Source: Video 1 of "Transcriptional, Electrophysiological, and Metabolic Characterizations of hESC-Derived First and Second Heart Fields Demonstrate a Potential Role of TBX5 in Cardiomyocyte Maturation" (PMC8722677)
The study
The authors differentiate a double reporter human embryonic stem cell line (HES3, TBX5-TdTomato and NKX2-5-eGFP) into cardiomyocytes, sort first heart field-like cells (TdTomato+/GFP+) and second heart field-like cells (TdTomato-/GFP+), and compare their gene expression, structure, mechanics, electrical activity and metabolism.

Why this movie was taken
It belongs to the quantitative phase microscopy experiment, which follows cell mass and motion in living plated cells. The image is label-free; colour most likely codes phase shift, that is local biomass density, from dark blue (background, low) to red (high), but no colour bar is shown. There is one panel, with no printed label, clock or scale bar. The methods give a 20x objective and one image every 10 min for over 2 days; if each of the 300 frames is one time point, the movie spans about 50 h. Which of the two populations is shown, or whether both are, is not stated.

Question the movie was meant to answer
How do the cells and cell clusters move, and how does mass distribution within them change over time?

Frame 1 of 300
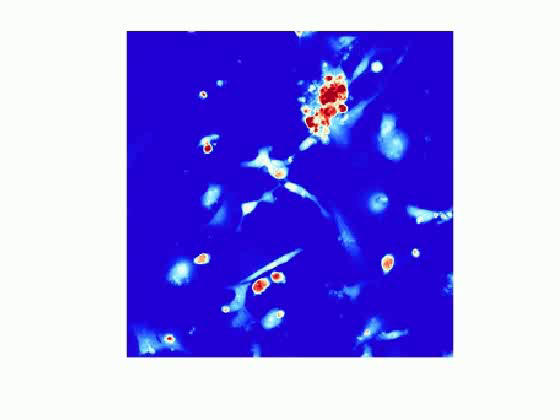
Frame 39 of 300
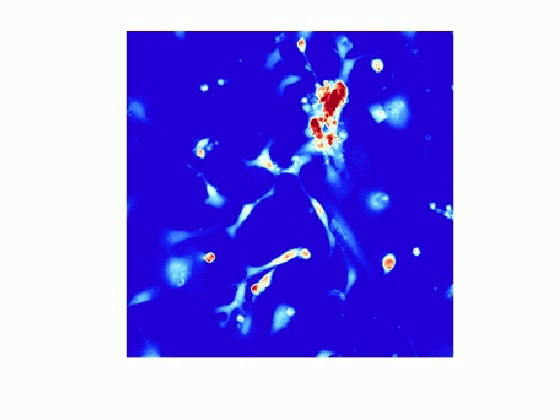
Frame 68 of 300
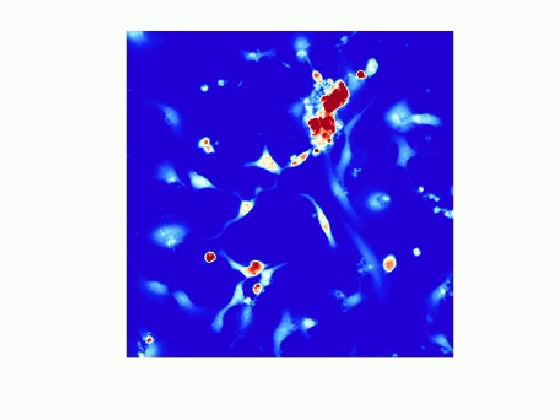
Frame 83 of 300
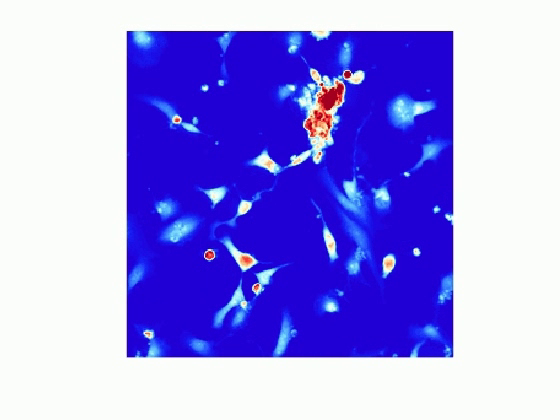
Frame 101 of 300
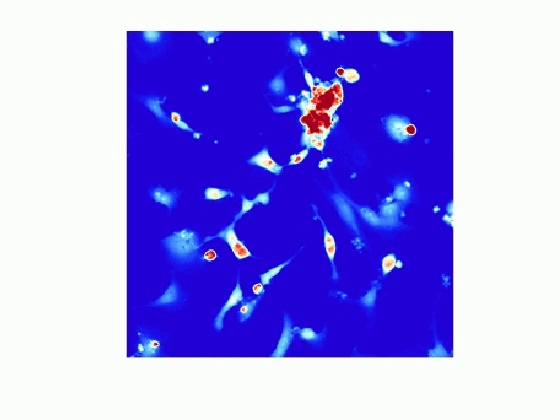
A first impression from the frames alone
Long-stationary small bodies move only when a pale crawling cell reaches them, as if migrating cells sweep up debris. Seen in frames: the compact body hardly moves up to about frame 69, then shifts back and forth with an elongated cell that touches it (77-137). The small upper-left sphere holds one position up to frame 197, then is gone from it by 206, when pale cells have arrived; similar dots then sit on those cells (206-225). The tiny speck keeps almost the same position from roughly frame 43 to 225, then is displaced or lost as a pale strip-like cell arrives (225-240). The notes describe individual carried bodies, but not this repeated sequence of long immobility followed by displacement at first contact. Established knowledge: non-professional phagocytes such as fibroblasts can bind and engulf dead cells. Inference: the pale cells may be a migratory, non-myocyte-like or immature population that collects dying cells and debris, which would redistribute mass between cells in a way that single-cell mass tracking would misread.

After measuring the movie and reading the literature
Crawling cells move some small resting bodies
In one movie of a heart-cell culture, four of six abrupt departures of small resting bodies came as a thin cell edge reached them, but another body jumped with no cell near, one was touched without moving, and one supposed piece of debris is a heart cell labelled in the paper.

The first reader proposed that three small stationary bodies move only when a pale crawling cell reaches them, as if cells sweep up debris. Two of the three behave roughly so, the third does not, and 'only' is wrong.

First, the evidence against. The upper-left sphere jumped about 6.5 px at frames 26-28 with no cell visible nearby. Another body sat at a cell edge for tens of frames and was left behind, and a dot was touched several frames before it was finally taken. The 'compact body with hat' is labelled as the example SHF cell in the paper's own fluorescence panel of this field. It remodels before contact and lengthens itself 7-10 frames after a pale cell touches it. A GFP-positive round body elsewhere also respreads late in the movie. Stationary and compact does not mean dead.

Second, the evidence for. Six abrupt departures of isolated bodies could be followed. A cell edge was seen arriving in four, one was ambiguous and one had no contact. Compared with each body's own resting period, arrival is individually clear for the sphere at frame 199 and the speck at 227 (ranks 0.006 and 0.008), borderline for the dot (0.056), and not distinguishable for the other two (0.165, 0.114). The sphere had rested about 28 h at the stated interval and then rode the cell. The speck was carried and later shed. Stage drift is negligible.

Third, mechanism. Pulling predicts a first move towards the arriving cell. This held clearly in two of five, weakly in one, and was opposite in two. So displacement by cell contact is well supported for the sphere and the speck; capture and inward pulling is supported for the sphere and one right-hand body; adhesion, actin flow and engulfment are untested. Whether the moving cells are non-myocytes is also untested: several pale cells lack visible GFP at frame 1, but illumination is uneven and the later carriers cannot be traced back.

The paper does not report the behaviour in its text, in Figure 2F or in its five supplementary images. Astrocytes that drag corpses by their processes are the nearest opened precedent, followed by bead transport on fibroblasts and uptake by dermal fibroblasts. What remains new is only the setting, in one field. The useful residue is a caution: the labelled SHF example travels with an attached dense sphere and is touched by another cell, though whether that affected the published numbers is unknown.

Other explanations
1. Pushing or dragging without pulling: about 0.25 for A, B and H together, 0.5-0.6 for C. For: C first moves away from the cell body (cosine -0.39). Against: A and H move to the cell (0.92, 0.98).
2. Fluid disturbance or floating off: about 0.6 for A at frames 26-28 (slightly raised frame difference; but its neighbour B did not move), about 0.3 for N, about 0.1-0.2 for H and B, <0.1 for A at 200 and C.
3. Engulfment of dead cells by non-professional phagocytes: at most 0.2 for any one body. For: riding on the cell. Against: C shed, H parked, no uptake or mass gain measurable.
4. The bodies are cells rather than debris: shown for one of the reader's three. The hat body is the paper's labelled SHF cell and lengthens itself. A separate GFP-positive round body respreads at 271-282. Sphere A is strongly TdTomato-positive at frame 1, so cell-derived; alive or dead is unknown.
5. Chance coincidence of contact and departure: not excluded for H (0.165) or N (0.114), borderline for B (0.056), unlikely for A and C.
6. Drift, splice or compression: excluded for 5-20 px moves, although compression hides the thinnest lamellae and so could hide a contact at A's early jump.

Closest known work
Nearest, PMC3312890 (opened, passages): cultured astrocytes adhere to dead cells by their processes, drag them to the cell body and engulf them. Same: process contact then dragging, as in H and perhaps B. Differs: neural scratch model, and engulfment demonstrated there but not here.
PMC5299216 (opened, passages): beads attached to the fibroblast lamellipodium edge move rearward with actin. Same: rearward carriage, as in A. Differs: coated beads and optical trap, far shorter times.
PMC7461560 (opened, passages): dermal fibroblasts move towards and take up melanosome clusters and apoptotic melanocytes. Same: mesenchymal cells collecting cell-derived bodies. Differs: uptake proven.
PMC5712531, PMC6796833: seen in search only, not opened. Four further searches gave no closer title for stem-cell cardiac cultures or QPI.
Left as new: only the setting, a few events in one hESC-derived heart-field culture seen by QPM.

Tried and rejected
A first version of this report said the bodies usually move towards the arriving cell; the direction test supports that clearly in 2/5 only, so the claim was narrowed. A wide-window tracker failed on C and was redone with a 3 px window. D, E, F, G, I, J and K were inspected but not counted: too faint, at the border, or overlapped by cells so that departure cannot be told from masking; this selection could favour clear events. Linking the hat body's dense sphere to the later dot at 193-240 was rejected, because it left the field. The round GFP-positive body was judged by eye because the fixed-window tracker did not hold it. Host mass gain was not measured: no colour bar, saturated reds.

